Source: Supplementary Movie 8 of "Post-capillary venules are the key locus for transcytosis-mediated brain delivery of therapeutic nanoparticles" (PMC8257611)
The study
The authors inject fluorescent liposome nanoparticles (about 135-140 nm) carrying antibodies against the transferrin receptor into the bloodstream of living mice, and use two-photon microscopy through a cranial window over the somatosensory cortex to follow how brain vessels and the surrounding tissue handle them.

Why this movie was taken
It follows an individual nanoparticle signal near a cortical microvessel. Tie2-GFP mouse: endothelial cells express cytosolic GFP (green). Red is the nanoparticle label (RI7-L-A550, Atto 550), including nanoparticles circulating in the vessel lumen. The white circle is drawn by the authors to mark the nanoparticle they follow. Single panel. The printed clock runs from 0.00 to 51.20 s over 81 frames, about 0.64 s apart. Scale bar 10 µm. The vessel type, the time since injection and whether the mouse was anaesthetised or awake are not stated for this movie.

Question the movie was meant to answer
Where is the marked nanoparticle relative to the vessel wall, and does its position change over time, and if so how?

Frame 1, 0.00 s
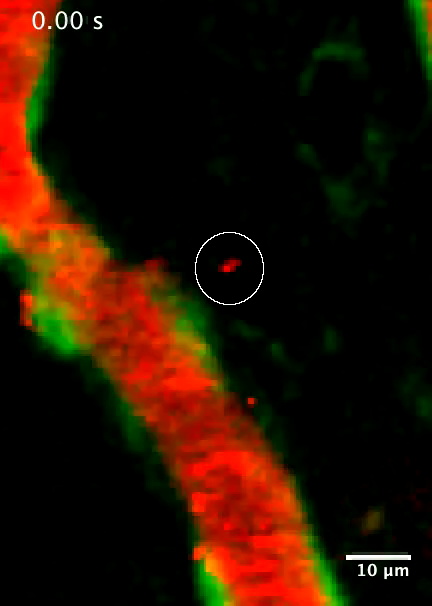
This cortical microvessel is a tube of endothelial cells, marked by cytosolic GFP, carrying blood loaded with liposomes. Tight junctions and low vesicle traffic normally keep particles this large in the lumen. The antibodies on these liposomes bind the transferrin receptor, which brain endothelium uses to take up iron-loaded transferrin. Binding can draw a carrier into an endosome, but in other work much antibody cargo goes on to lysosomes rather than being released on the brain side [PMC9608573]. The movie asks whether a carrier lies beyond the endothelium, and whether it moves there.

At the start, liposome label fills the lumen, its mottling probably reflecting passing blood cells that exclude it. The lumen is roughly 14 µm wide, so this is larger than a typical capillary. The GFP rim is uneven, with a thick part near the bend that may be an endothelial cell body. The marked signal is separate from the lumen, roughly 6-7 µm beyond the nearest visible GFP edge, so it probably sits in perivascular space, in the tissue beside it or in a perivascular cell. Other puncta lie closer to the wall. One optical plane cannot exclude endothelium above or below. The signal is elongated, about 1.8 by 1.0 µm, far larger than one 135 nm liposome, so it could be one liposome blurred by the optics and by its own movement, a small cluster or a loaded vesicle. One frame says nothing yet about movement or how it got there.

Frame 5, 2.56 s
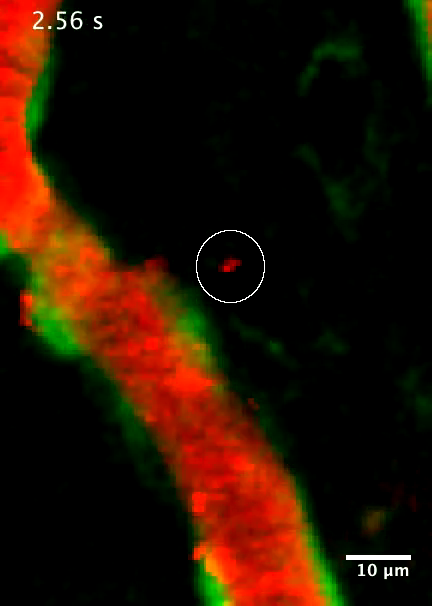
The marked carrier is not diffusing freely: it holds its place beyond the endothelium for the whole 2.56 s, shifting by only about 0.1 µm. A free 135 nm liposome in water-like fluid would typically wander several micrometres in that time, so this signal is probably bound to basement membrane, enclosed in a perivascular cell's vesicle, or trapped in narrow extracellular space. Stillness cannot separate these options, and slow transport could still appear later.

Inside the vessel, the fine mottling keeps changing as blood passes, while a bright patch along the endothelial edge and several puncta at the wall stay fixed. That fits carriers attached to or taken up by endothelium, though the receptor itself is not imaged. A small punctum at the outer edge of the wall on the carrier's side, farther along the vessel, loses about two thirds of its signal in place from the first frame onward, perhaps by leaving the focal plane or bleaching, so its fading does not establish transport.

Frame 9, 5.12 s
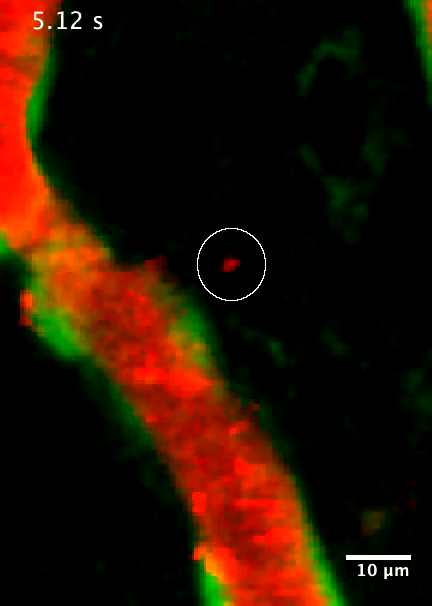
The marked carrier is still confined beyond the endothelium. Over this 2.56 s it moves about 0.2 µm, less than its own blurred width, and it comes no closer to the GFP-labelled wall. With so little net displacement over 5.12 s, free diffusion is even less likely, but binding, trapping in narrow extracellular space and enclosure in a vesicle all remain possible. Directed transport, if it happens, has barely begun or is too slow to tell from jitter yet.

The lumen changes more. The liposome-rich patch near the wall, present since the start, stays bright in place, and at 5.12 s further bright spots and short streaks join it. Flowing blood should clear a free particle from view within a frame, so the patch may be liposomes held for a while at the endothelium or carried by a slow, adherent blood cell, unless frame averaging prolonged it. The streaks are probably fast clusters or labelled cells crossing the scan. The puncta fixed at the wall stay in place, and no carrier is seen crossing the endothelium.

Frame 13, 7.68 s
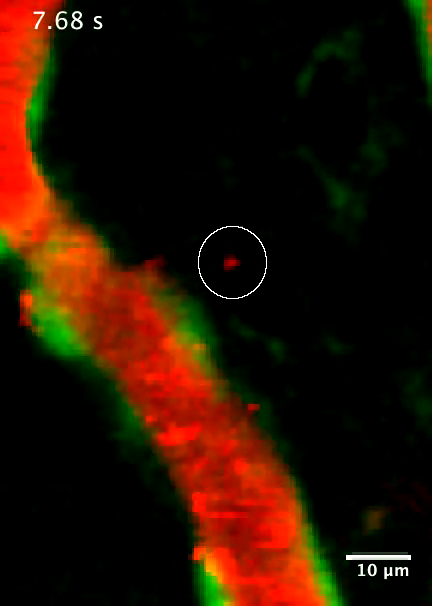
The marked carrier remains held close to its place beyond the endothelium, but its small shifts begin to add up. It moves about 0.3 µm over this interval and about 0.5 µm since the start, all in one direction, obliquely away from the GFP-labelled wall. This is well within its own blurred width, and the signal also becomes less elongated, so a change in shape or brightness could account for part of it. Tethering, enclosure in a vesicle or tight extracellular confinement still fit, and active transport is not shown.

The blood keeps renewing the luminal liposome signal: the bright band near the wall breaks up, a small spot along the edge fades by about 7 s, and a new patch appears at 7.68 s. Thin streaks, however, appear suddenly and then fade in the same place over several frames, which a fast-moving particle cannot do, so each frame probably carries over signal from earlier ones. My earlier reading of the lingering patch as held liposomes or a slow cell is therefore weakened. Such averaging would also smooth small jitters of the marked carrier and make its position lag slightly, but would not hide steady drift.

Wall puncta that persist throughout remain better candidates for carriers bound to or inside endothelium; none detaches outward.

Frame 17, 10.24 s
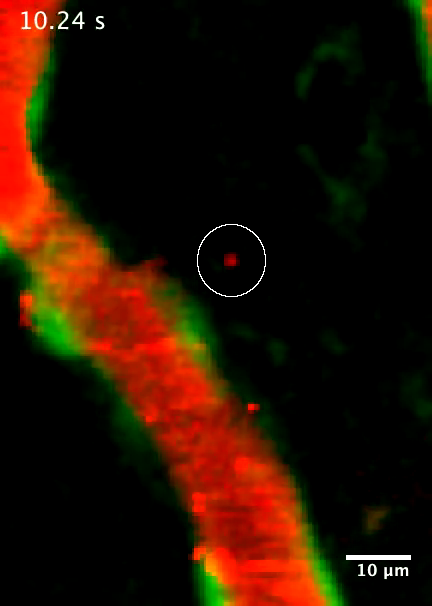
The marked carrier stays close to its starting place beyond the endothelium, with a first hint of directed movement. It shifts about 0.4 µm, as much away from the nearby wall as along it, in the same direction as its earlier small shifts, and has now moved about 0.9 µm in all. The wall-associated puncta stay put, so movement of the whole tissue does not readily explain it. The total is still within the signal's blurred width and its outline has become rounder, so local rearrangement remains possible. A further shift in the same direction would favour transport.

In the lumen, the liposome patch seen at 7.68 s fades in place over about 2 s rather than sliding downstream, which again suggests frame averaging of a brief passage. New streaks appear upstream or downstream as blood renews the signal. A rounder luminal spot beside weak GFP signal persists, so it may be carriers held on endothelium slightly above or below the focal plane. One punctum at the outer edge brightens without moving, and no carrier visibly crosses the wall.

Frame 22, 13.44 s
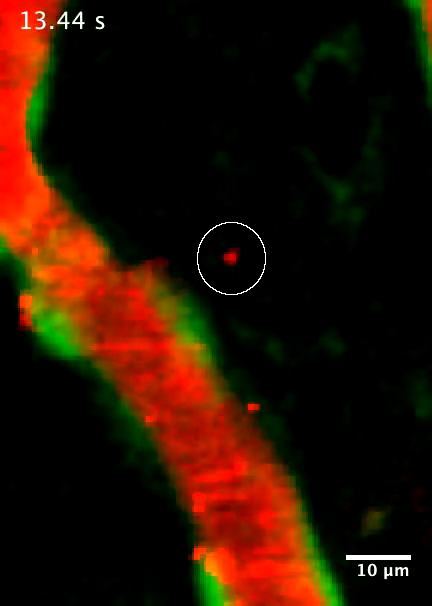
The marked carrier keeps creeping, very slowly, in the direction it has held since its first small shifts. It moves about 0.5 µm in 3.2 s, near 0.15 µm/s, partly away from the nearby wall and partly along it, with a slightly larger step and a brightening at the end. Its total displacement, about 1.4 µm, now roughly matches its blurred width, and fixed wall puncta argue against whole-tissue motion. A loaded vesicle or a liposome working through narrow extracellular space could do this. A slow change in focus or shape becomes less convincing because the shifts do not reverse, but further displacement is needed to be sure.

The blood changes more abruptly. Rounded patches of liposome label appear near the bend at 12.16 s, where GFP overlaps the lumen, and spread or are replaced by 13.44 s. They are probably passing clusters or labelled blood cells, prolonged by averaging; their transience argues against lasting uptake by the endothelium there. The persistent wall puncta do not detach, and no carrier is seen crossing.

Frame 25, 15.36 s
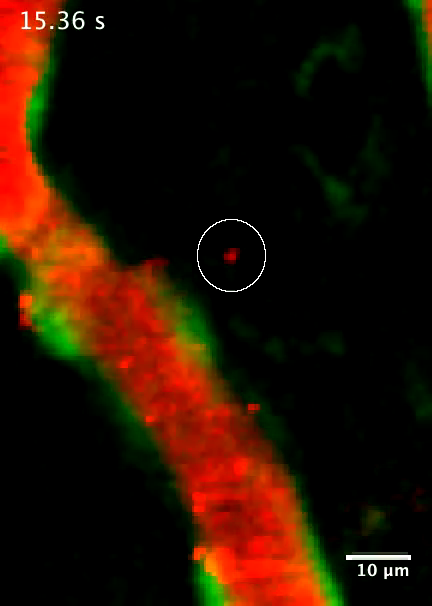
The marked carrier continues its slow creep beyond the endothelium. It moves about 0.25 µm in 1.9 s, still in the same direction, while the wall puncta hold still. It also keeps advancing as its signal dims, which makes a brief change in brightness or focus a less complete explanation for the shifts so far, now about 1.6 µm in all. A loaded vesicle creeping within a perivascular cell, or a carrier working through a narrow pocket of extracellular space, would both fit.

In the lumen, the liposome streak below the bend fades in place by 14.72 s, and a compact spot appears near the opposite wall at 15.36 s. This is probably blood renewing its cargo, and one frame cannot show whether the new spot is held at the endothelium. No wall punctum detaches or crosses.

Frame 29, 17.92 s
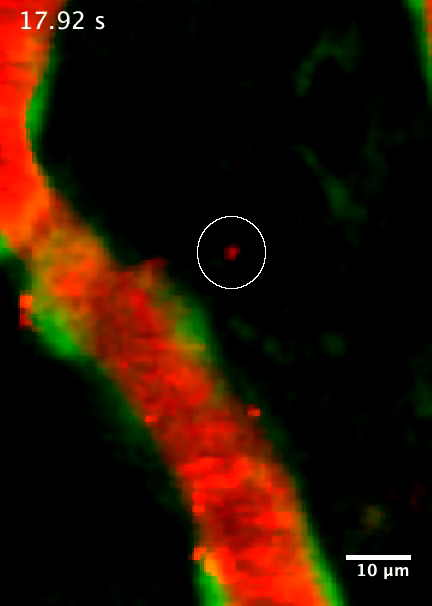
The marked carrier now shows a better case for slow directed displacement than for jitter about one place. It moves about 0.5 µm gradually over these 2.56 s, near 0.2 µm/s, obliquely away from the nearby wall. This continues the direction of every earlier shift, so it has travelled about 2 µm since the start, more than its blurred width. A vesicle being carried inside a perivascular cell, or a carrier moving through a narrow extracellular channel, would fit.

A punctum at the outer wall urges caution: it dims, then brightens almost 1 µm the other way along the vessel. Opposite shifts rule out simple whole-tissue drift, but show that a bound carrier, or a changing cluster, can appear to move this far.

In the lumen, the compact spot near the opposite wall fades, so stable endothelial capture there is unlikely. New liposome-rich patches appear at 16.64 and 17.92 s, probably as blood passes. No punctum crosses the wall.

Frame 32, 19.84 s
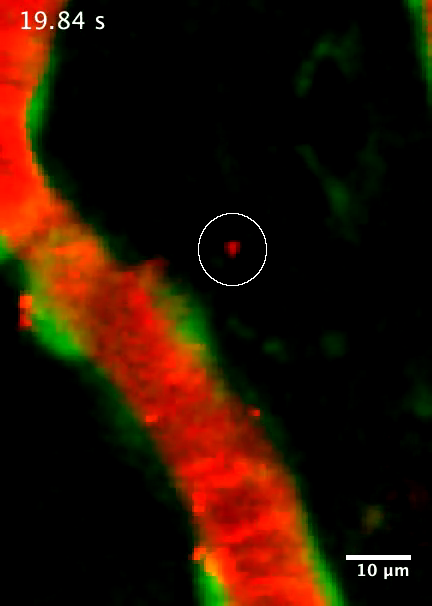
The marked carrier is now clearly moving in a sustained direction beyond the endothelium, and faster than before. It advances almost 0.8 µm in 1.9 s, about 0.4 µm/s, somewhat more away from the nearby wall than along it. This continues the earlier direction, so its displacement since the start is almost 3 µm, well beyond its blurred width. The wall puncta used as landmarks and the GFP-labelled endothelium hold still, so tissue drift does not explain it.

Gradual, one-way movement fits a loaded vesicle pulled by motors along the cytoskeleton of a perivascular cell, though in cultured astrocytes only a minority of endocytic vesicles moved directionally over 30 s [PMC3423045]. Slow fluid flow or guided drift in a narrow extracellular channel fits as well, because neither perivascular cells nor extracellular space is labelled here.

The outer-wall punctum dims without leaving. In the lumen, the liposome-rich band lingers, probably through frame averaging, while the darker patch beside it partly fills in as blood passes.

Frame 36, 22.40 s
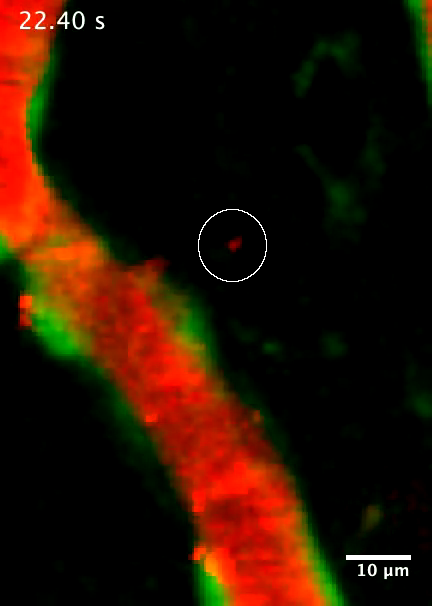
The marked carrier keeps moving slowly outward from the vessel. It covers about 0.6 µm in 2.56 s, near 0.25 µm/s, slower than in the burst just before, and now goes more away from the nearby endothelium than along it. Its displacement since the start is about 3.4 µm, while the vessel's GFP outline and most wall puncta stay put, so local jitter no longer explains it. It now lies roughly 9-10 µm beyond the nearest visible GFP edge, probably in the parenchyma, a wide perivascular space or a cell process.

The pace suits motor-driven vesicle transport, but does not single it out. Perivascular flow around surface arteries in other work is far faster, about 19 µm/s [PMC6242982]. In this study's laser-extravasation recording, however, one liposome signal in the tissue beside a venule drifted about 11 µm in 80 s, near 0.14 µm/s, while most beside a capillary hardly moved. Slow extracellular drift is therefore a realistic alternative. The signal dims and elongates, perhaps as it slips out of focus.

The outer-wall punctum almost fades without travelling outward, so it does not show a crossing. Luminal patches change as blood passes.

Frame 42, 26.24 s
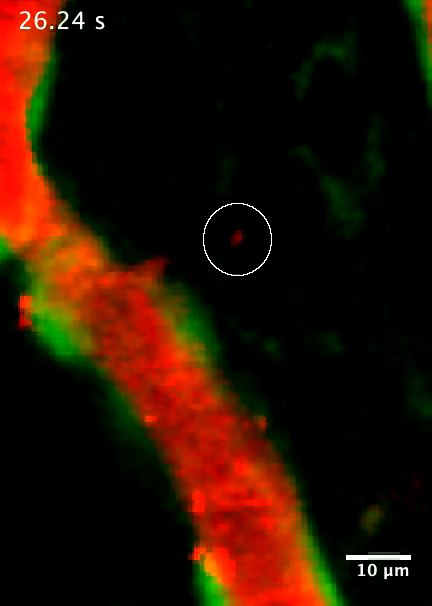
The marked carrier keeps being moved away from the vessel, slowly and without reversing. It covers about 1.1 µm in 3.84 s, near 0.3 µm/s, mostly outward from the wall. It has now gone roughly 4.5 µm since the start, several times its own blurred width, and lies more than 10 µm beyond the nearest visible GFP edge. Free diffusion would scatter more and reverse, so this steadier path strengthens the case for directed or channelled transport. A vesicle hauled by motors in an unlabelled cell process and slow drift along an extracellular channel both predict it. The signal stays elongated roughly along its path, which frame averaging of a moving spot could also cause.

The outer-wall punctum that had nearly faded brightens again by about 23-24 s and shifts about 1 µm along the vessel, then largely stays put, so its fading was not departure. A pointed liposome-rich projection beside the bend also holds still, perhaps carriers at the endothelium or a branch opening. No carrier crosses the wall.

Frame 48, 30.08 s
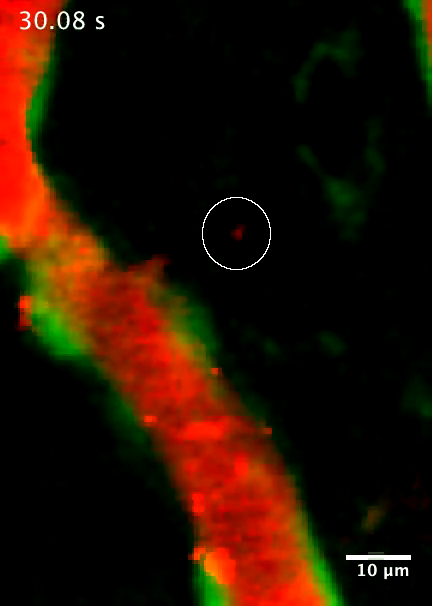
The marked carrier is still being moved away from its earlier position beyond the endothelium, but more slowly. It advances about 0.7 µm in 3.84 s, just under 0.2 µm/s, and slackens further toward the end without clearly stopping. It heads obliquely, partly outward and partly along the nearby wall, bringing its displacement since the start to roughly 5 µm. Slowing without reversal suits a vesicle whose motors pull unevenly, though a carrier meeting resistance in narrow extracellular space would look the same, and frame averaging blurs short changes in pace.

The outer-wall punctum creeps about 1.5 µm along the vessel, in the opposite sense, while another wall punctum stays fixed. This cargo may be moving within or along endothelium or an adjacent mural cell, so slow movement is not unique to the marked carrier, but it does not leave the wall.

A new punctum appears at the endothelial edge only at 30.08 s, perhaps newly arrived or newly in focus; one frame cannot show binding. Nearby, a luminal streak brightens from about 28.8 s, probably as liposome-rich blood passes.

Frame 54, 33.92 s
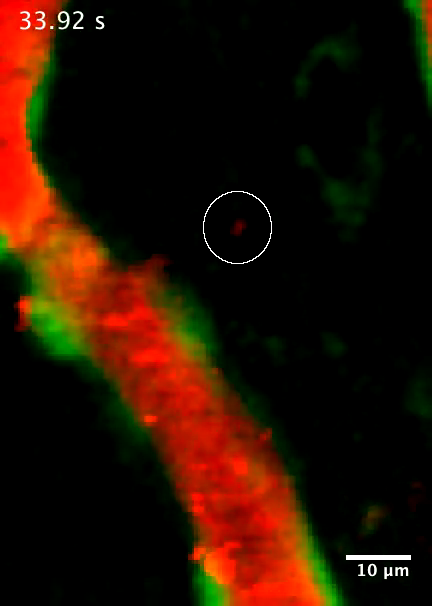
The marked carrier carries on past the slower spell, without having clearly stopped. It moves another 0.9 µm or so in 3.84 s, near 0.23 µm/s, close to its earlier pace. It again moves partly outward and partly along the vessel, taking its displacement since the start to about 6 µm, about 12 µm beyond the nearest visible GFP edge. Slowing and speeding up without reversal suits a vesicle moved unevenly by motors inside an unlabelled cell process, although a carrier catching and slipping in narrow extracellular space would look similar.

The punctum that appeared at the endothelial edge at 30.08 s fades in place over the next few seconds, just as averaging prolongs single passages in the lumen. It may have touched the endothelium briefly or left focus; stable capture is not supported. The punctum on the opposite wall stays fixed. New luminal patches near the bend at 33.92 s are probably blood renewing the label. No carrier visibly crosses the wall.

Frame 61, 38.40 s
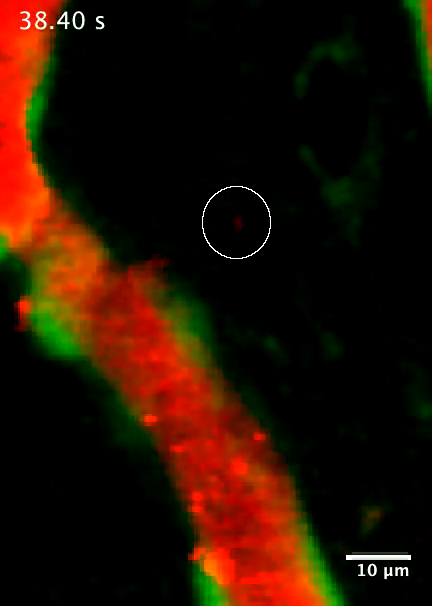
The marked carrier nearly pauses for the first time since it began to move, then resumes creeping through tissue beyond the endothelium. It shifts only about 0.1 µm from 33.9 to 35.8 s, then moves roughly 0.6 µm by 38.40 s, near 0.24 µm/s, partly outward and partly along the vessel. Its displacement since the start is now almost 7 µm. A pause and restart without clear reversal suits a vesicle moved in bouts by motors inside an unlabelled cell process, though catching and releasing in narrow extracellular space still fits. The carrier's signal dims strongly toward the end, probably from leaving the focal plane or bleaching, so its fading does not show degradation or release.

The punctum on the wall facing the carrier brightens, becomes more compact and shifts up to 1 µm toward the lumen while the opposite wall punctum stays fixed. This may be cargo moving within or along endothelium or a mural cell, but it shows no outward crossing. The luminal patches near the bend break up as blood passes, so they were not stable capture.

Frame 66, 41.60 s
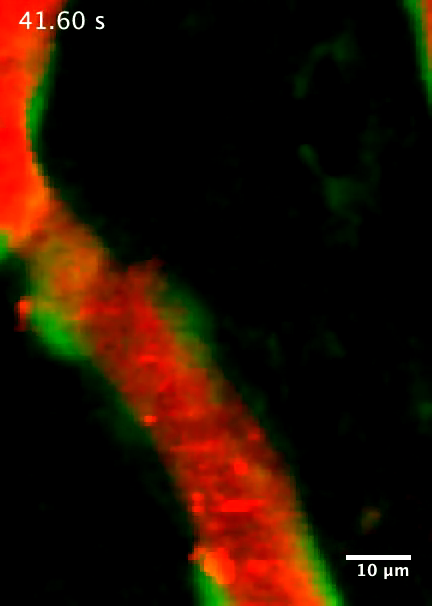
The marked carrier has gone from view, most likely because it no longer lies in the imaged plane while still in the tissue. Its signal fades over about 2 s, is barely detectable by 40.32 s, and is absent at 41.60 s. Frame averaging probably stretched this fade, so its apparent stillness at the end need not be another pause. The GFP-labelled wall and the lumen also dim by roughly a tenth or more around this time, so a small shift in focus may contribute as well as the carrier's own movement. Bleaching is possible, but the opposite wall punctum stays bright, and breakdown of the liposome cannot be judged from lost signal. It was last seen roughly 12 µm beyond the nearest visible GFP edge, after about 7 µm of slow, uneven movement at a mean near 0.2 µm/s. Its route and destination from here are unknown. Motor-driven vesicle transport and slow extracellular drift both remain open.

In the lumen, new liposome streaks appear at 39.68 and 41.60 s as blood passes; the earlier ones linger and weaken in place, as averaging predicts. The punctum on the wall facing the carrier dims without leaving, while the opposite one holds. No carrier visibly crosses the endothelium.

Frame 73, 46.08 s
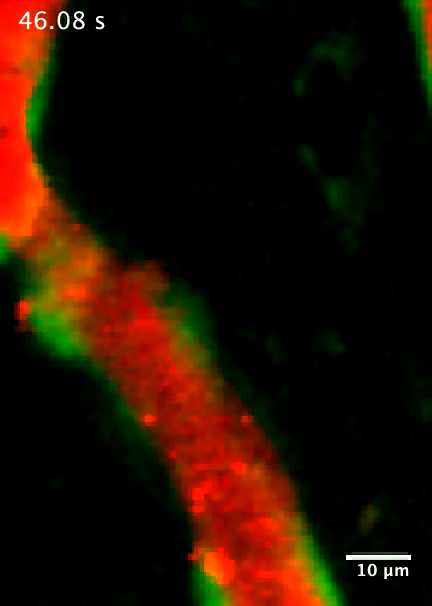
The marked carrier does not return to the imaged plane, so its route and fate remain unknown. A brief wobble in focus becomes less likely; continued movement out of plane, a small lasting change in focus, which the still dimmer GFP wall allows, or bleaching still fits.

At the wall the carrier had faced, the punctum fades by about 43.5 s while another emerges roughly 3 µm along the same edge, clear by 44.80 s and stable to 46.08 s. Liposomes may have detached and reattached along the endothelium, or vesicle cargo may have moved quickly within it. Equally, one carrier may have left as another arrived, since averaging makes a hop and a replacement look alike. The earlier dimming could therefore have been the start of departure, but no outward crossing is visible.

A faint spot at the opposite wall appears by 44.80 s and weakens again, fitting a brief contact, while the established punctum there stays fixed. Luminal streaks fade in place by 44.80 s as averaging predicts, and liposome label brightens at the bend, probably with passing blood.

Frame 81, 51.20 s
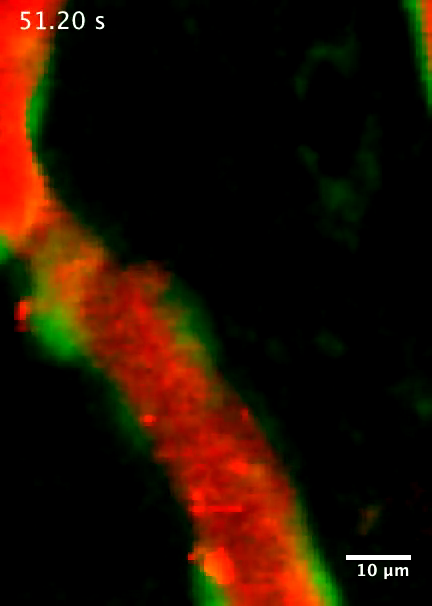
The endothelial wall keeps its liposome cargo in place, and the marked carrier does not come back. It has now been out of view for about 10 s, so a brief focus wobble is very unlikely, and its destination stays unknown.

On the wall the carrier had faced, the recently arrived punctum survives the whole interval, about 6-7 s in all, but dims slightly and creeps about 0.7 µm along the edge. It therefore outlasts the brief contacts seen earlier, fitting liposomes bound to endothelium or just taken up, though not proving internalisation. The opposite wall punctum stays fixed, probably more firmly held. In the lumen, short streaks appear at 46.72 and 49.28 s, probably liposome clusters or labelled cells sweeping past, stretched by averaging.

Overall, the movie shows a carrier already beyond the endothelium that first creeps barely perceptibly, then moves away from the wall more quickly, about 7 µm in all along a nearly straight path with one clear near-pause. A vesicle hauled by motors and slow drift in a perivascular or extracellular channel both fit, and its original crossing was never seen.

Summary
Brain endothelium normally keeps liposomes in the blood. Antibodies on these carriers bind its transferrin receptor, which can hold them at the wall or draw them into vesicles. Throughout the 51.20 s, blood renews the luminal liposome signal, while the GFP-labelled endothelium keeps its shape and several wall puncta stay in place.

The marked carrier is already beyond the endothelium at 0.00 s. It shifts only about 0.9 µm by 10.24 s, far less than free diffusion would give, but already in the direction it keeps afterwards. It then creeps away at about 0.15–0.2 µm/s, speeds up to 0.2–0.4 µm/s from about 18 s, nearly pauses only around 34–36 s, and restarts. By 33.92 s it is about 6 µm from its start, and by 39 s about 7 µm. It fades by 40–41 s, probably by leaving the imaged plane, and does not return; the vessel also dims somewhat, so a small focus change may contribute. Each frame carries over signal from the preceding few seconds, so short steps, pauses and the final fade are smoothed.

The nearly straight path shows directed or channelled movement, not free diffusion. It does not say what drives it. A vesicle hauled by motors in an unlabelled cell would fit. So would slow drift in perivascular or extracellular space: in this study's laser-extravasation recording, one liposome signal beside a venule drifts at about 0.14 µm/s, while most beside a capillary hardly move. A crawling cell carrying the liposome is also possible, though the compact signal does not look like the heavily loaded immune cells in the study's leukocyte recording.

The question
Mostly answered for position, not for mechanism. In the imaged plane, the carrier lies outside the GFP-labelled wall, about 6–8 µm from the nearest visible edge at 0.00 s and about 12 µm at 33.92 s. Its position does change: by about 0.9 µm at 10.24 s, 2.9 µm at 19.84 s and 6.1 µm at 33.92 s, obliquely away from the wall, slowly and without clear reversal. Stationary endothelium and fixed puncta rule out tissue drift as the main cause. By 51.20 s it has long been absent. The movie does not show it crossing the endothelium, its depth, its compartment, its fate, or whether the signal is an intact liposome.

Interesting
1. A punctum along the wall facing the carrier lies about 6 µm farther along the vessel at 33.92 s than at 0.00 s, roughly opposite to the carrier, most of it covered after about 16 s at a similar pace. Cargo may travel within endothelium or a mural cell. Confidence is low to moderate, because it dimmed repeatedly and may have been replaced. Faster volumetric tracking with pericytes labelled would test this.

2. The marked carrier changes pace and nearly pauses once without clear reversal. This could be motor transport, catching in narrow extracellular space, or slow fluid drift. The directed path is fairly certain, the mechanism is not. Labelling astrocytes, microglia or perivascular macrophages, acutely disrupting microtubules, and co-injecting an untargeted particle into the perivascular space would help separate these. Unaveraged frames would show whether the movement is truly stepwise.

3. Liposome label persists on the outer side of the thick endothelial region near the bend, in every frame shown. It could be cargo in a perivascular cell, or in thin endothelium too faint to see. Its persistence is fairly certain, its location is not. Z-stacks with basement-membrane labelling, then correlative electron microscopy, would settle it.

